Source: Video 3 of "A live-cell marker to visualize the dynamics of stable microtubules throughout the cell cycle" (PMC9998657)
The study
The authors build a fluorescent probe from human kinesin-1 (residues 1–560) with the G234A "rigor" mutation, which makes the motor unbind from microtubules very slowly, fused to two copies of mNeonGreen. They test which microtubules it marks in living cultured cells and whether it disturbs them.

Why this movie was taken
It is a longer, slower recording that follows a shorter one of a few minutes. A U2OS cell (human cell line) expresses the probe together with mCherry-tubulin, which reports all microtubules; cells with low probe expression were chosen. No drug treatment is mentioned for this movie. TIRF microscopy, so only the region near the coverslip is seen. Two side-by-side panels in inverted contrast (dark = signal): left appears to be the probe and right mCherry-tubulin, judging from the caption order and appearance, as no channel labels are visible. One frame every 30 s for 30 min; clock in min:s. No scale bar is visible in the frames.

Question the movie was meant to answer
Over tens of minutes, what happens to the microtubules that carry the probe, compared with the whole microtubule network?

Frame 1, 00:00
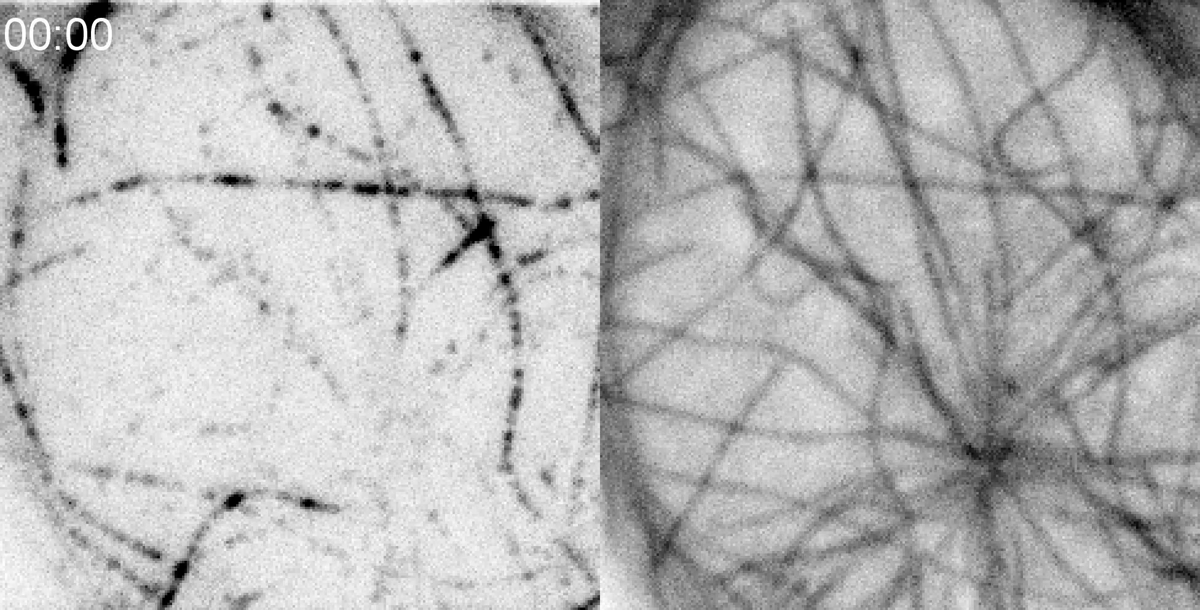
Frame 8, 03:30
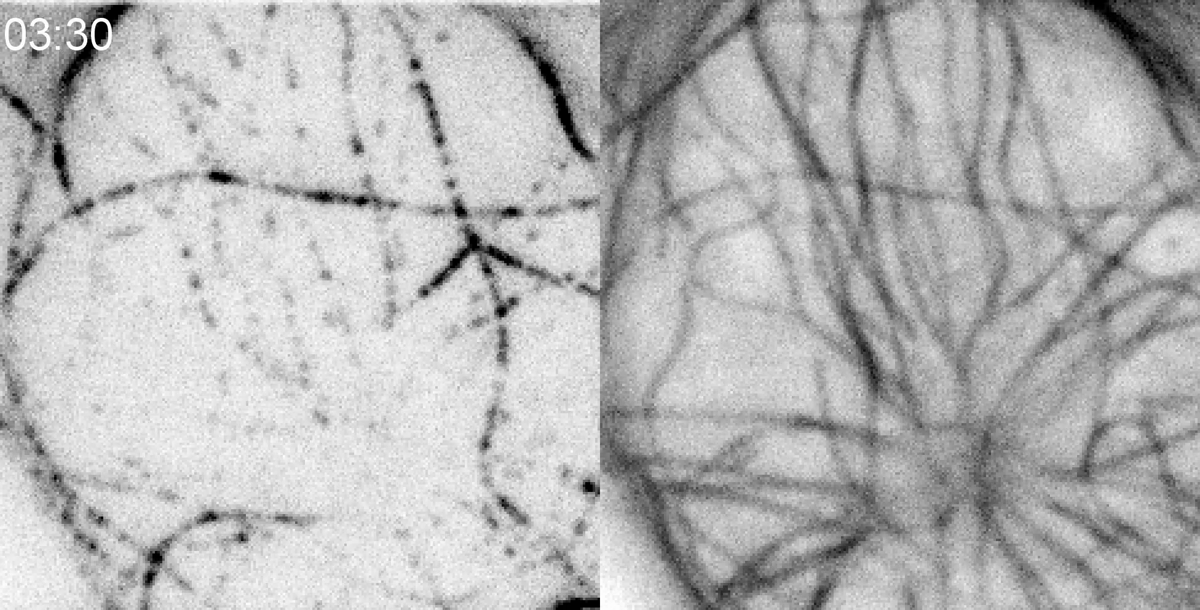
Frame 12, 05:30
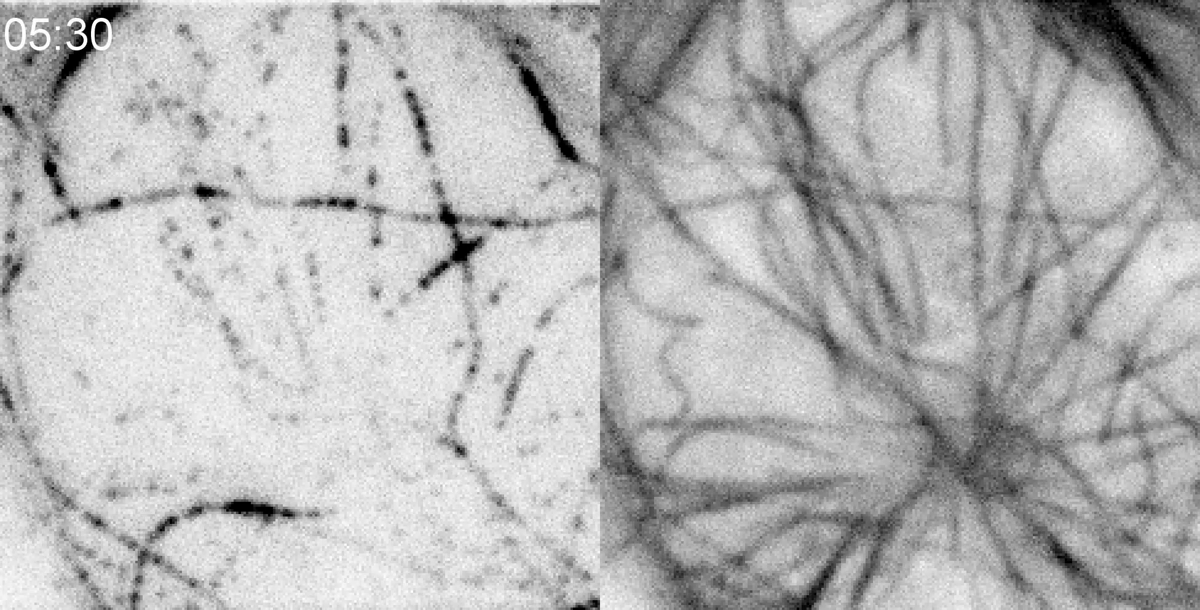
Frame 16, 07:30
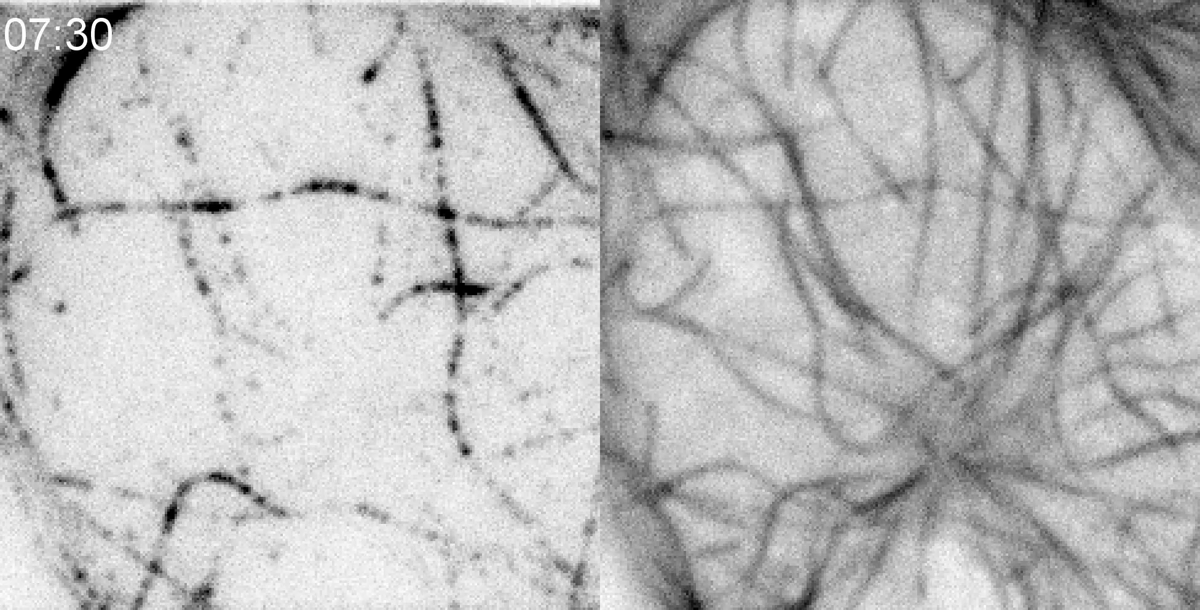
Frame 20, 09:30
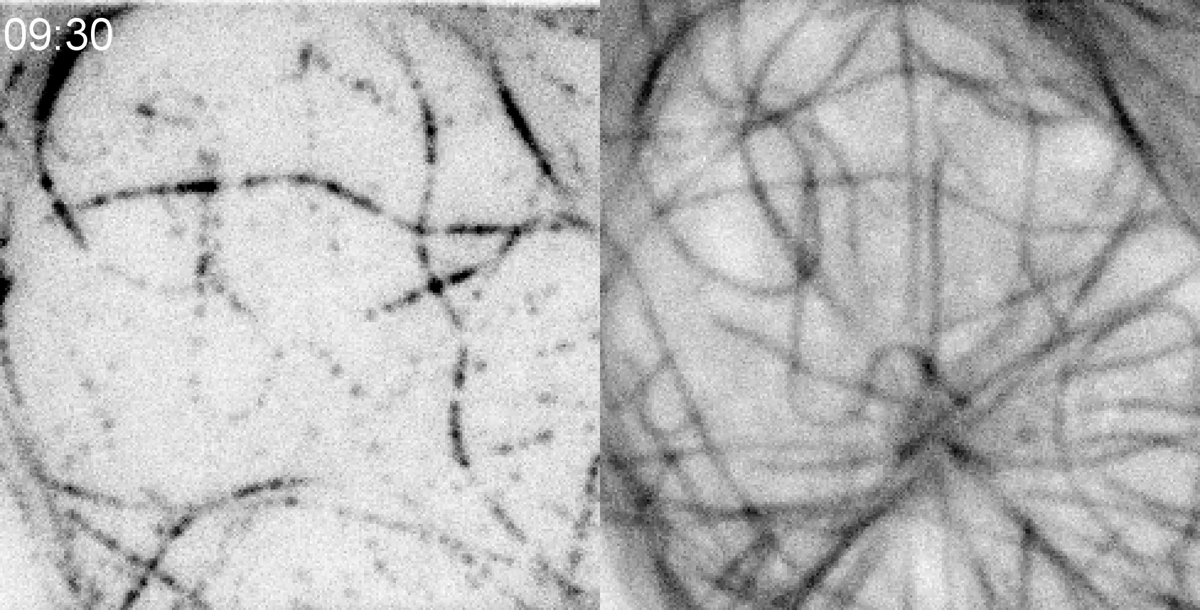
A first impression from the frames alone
The most heavily marked microtubule is unusually faint in mCherry-tubulin: a possible sign of lattice age. Seen: the cross-cell track carries strong probe yet has a faint tubulin counterpart throughout. Its strong probe signal shows it lies within the TIRF layer, so depth alone is an awkward explanation. Around 23:00-24:00 a tubulin line near the weakly marked companion looks at least as strong as the one on the heavily marked track, though crossing filaments could add to it. Inference: the long-lived lattice may have assembled when less mCherry-tubulin was available, or may contain less tagged tubulin, so tubulin brightness could report age. Simpler alternatives: most comparison filaments are bundles, or a bright probe remains detectable slightly farther from the coverslip. The notes used the faintness only to argue that tubulin amount does not recruit probe.

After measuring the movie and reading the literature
A strongly marked microtubule is mildly tubulin-faint
One microtubule that carries a lot of probe looks faint in the tubulin channel, but measured per length it is only slightly below the typical unmarked line in the same cell, and nothing measured ties this to its age.

What cannot be tested here comes first: filament age, total tubulin and height are unknown, and no line was verified as a single microtubule. The evidence is one filament in one cell of a contrast-adjusted video.

By eye the cross-cell track looks pale in tubulin, also in the published merge. I traced it through 61 frames and measured tubulin where nothing crosses it. Synthetic lines added to empty parallel paths were recovered accurately. Its peak is 0.75 and its area 0.87 of the median unmarked segment in the same frame. By area it is in the lowest tenth in 4 of 61 frames and above the median in 17 of 61. With one tubulin detector for both, the area deficit is 10-17%; the most common unmarked area is nearly the same as the track's. So it is mildly faint, not unusually faint.

Does this follow the probe in general? The measurements disagree. Of the other filaments in this movie, 279 marked segments found in the tubulin channel equal unmarked ones (area 0.99, CI 0.93-1.06), and probe and tubulin are nearly unrelated over 2142 segments. That detector misses dim filaments. The 699 marked segments found in the probe channel are dimmer (area 105 against 145), which goes against my reading; they include the crowded cell edge and, unlike the unmarked set, had to pass no tubulin threshold. A matched-threshold test was not run. In 0 of 3 other measurable movies is there a clear deficit, although Video 2 is ambiguous by peak (29.0 against 31.1) and bundling could hide one in Videos 1 and 7.

The companion has at least comparable tubulin (1.08 times, higher in 12 of 17 frames) with 0.29 times the probe. The trace is biased upward, so this supports only that probe amount does not follow tubulin amount in this pair.

The likeliest explanation, by inference, is one slightly blurred microtubule judged against a network with bundles. Its wider tubulin line fits that, but its probe line is of normal width, so blur is not independently shown. Age is disfavoured because cells were imaged two days after transfection, but it is not excluded.

The paper does not measure this. Its nocodazole panel, where probe filaments outlast visible tubulin lines, resembles the claim but is confounded by free tubulin. Reading lattice age from label content is, from memory, an old idea from tubulin-injection studies.

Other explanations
1. Older lattice with less mCherry-tubulin (about 10%). For: the residual deficit; the dimmer probe-detected segments; the companion, at least as strong with less probe. Against: tubulin-detected marked segments are not dim; no clear deficit in 3 of 3 other movies; cells imaged 2 days after transfection. Age itself untested.
2. Depth in the TIRF field or focus. For: wider tubulin line. Against: strong probe of normal width. Red and green depths may differ; not testable here. Plausible contributor.
3. Comparison lines are bundles. For: the bright tail of unmarked segments. Plausible main contributor, but no bundle was resolved, and bundles among marked filaments could equally hide a deficit in V1 and V7.
4. Display processing. Methods list contrast adjustment, background correction and histogram-matching bleach correction; which was applied here was not found. Same-frame ratios suffer less.
5. Probe masking mCherry. Against: tubulin is not lower under bright probe patches than dim ones (21.1 vs 17.4). Unlikely.

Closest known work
Nearest opened: PMC9998657, the source paper. Same movie; it reports persistence, not tubulin brightness. It cites Schulze and Kirschner 1986, Webster 1987 and Infante 2000 for longer lifetime. What would be left as new is a tubulin deficit on marked lattices, which is not established here.
PMC7280784 (opened in part): labelled tubulin entering damaged lattices in vitro; differs in being repair in vitro.
PMC2749942 (abstract only): kinesin-1 selects stable microtubules; nothing on tubulin amount in the opening shown.
From memory, not opened: tubulin-injection studies recognised old microtubules by lack of newly added label; same logic, with a known label time.
Searches 25-27, 31, 32, 38 found no report of this deficit.

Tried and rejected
First companion trace zigzagged and was discarded; replaced by a slope-penalised trace. First V2 and V7 measurements used wrong panel registration; redone with a wider search (V2 4,22; V7 22,-7). Distance to the centrosome does not explain the difference: unmarked medians 32-35 in all bins. Probe patches masking tubulin: rejected. A time-course argument (raw peak falling from 28-32 to 13-16 near frames 25-28) was dropped: with crossings excluded the time-bin means vary only 25-31. Not run, for lack of calls: a matched-threshold test of probe-detected marked filaments away from the edge.

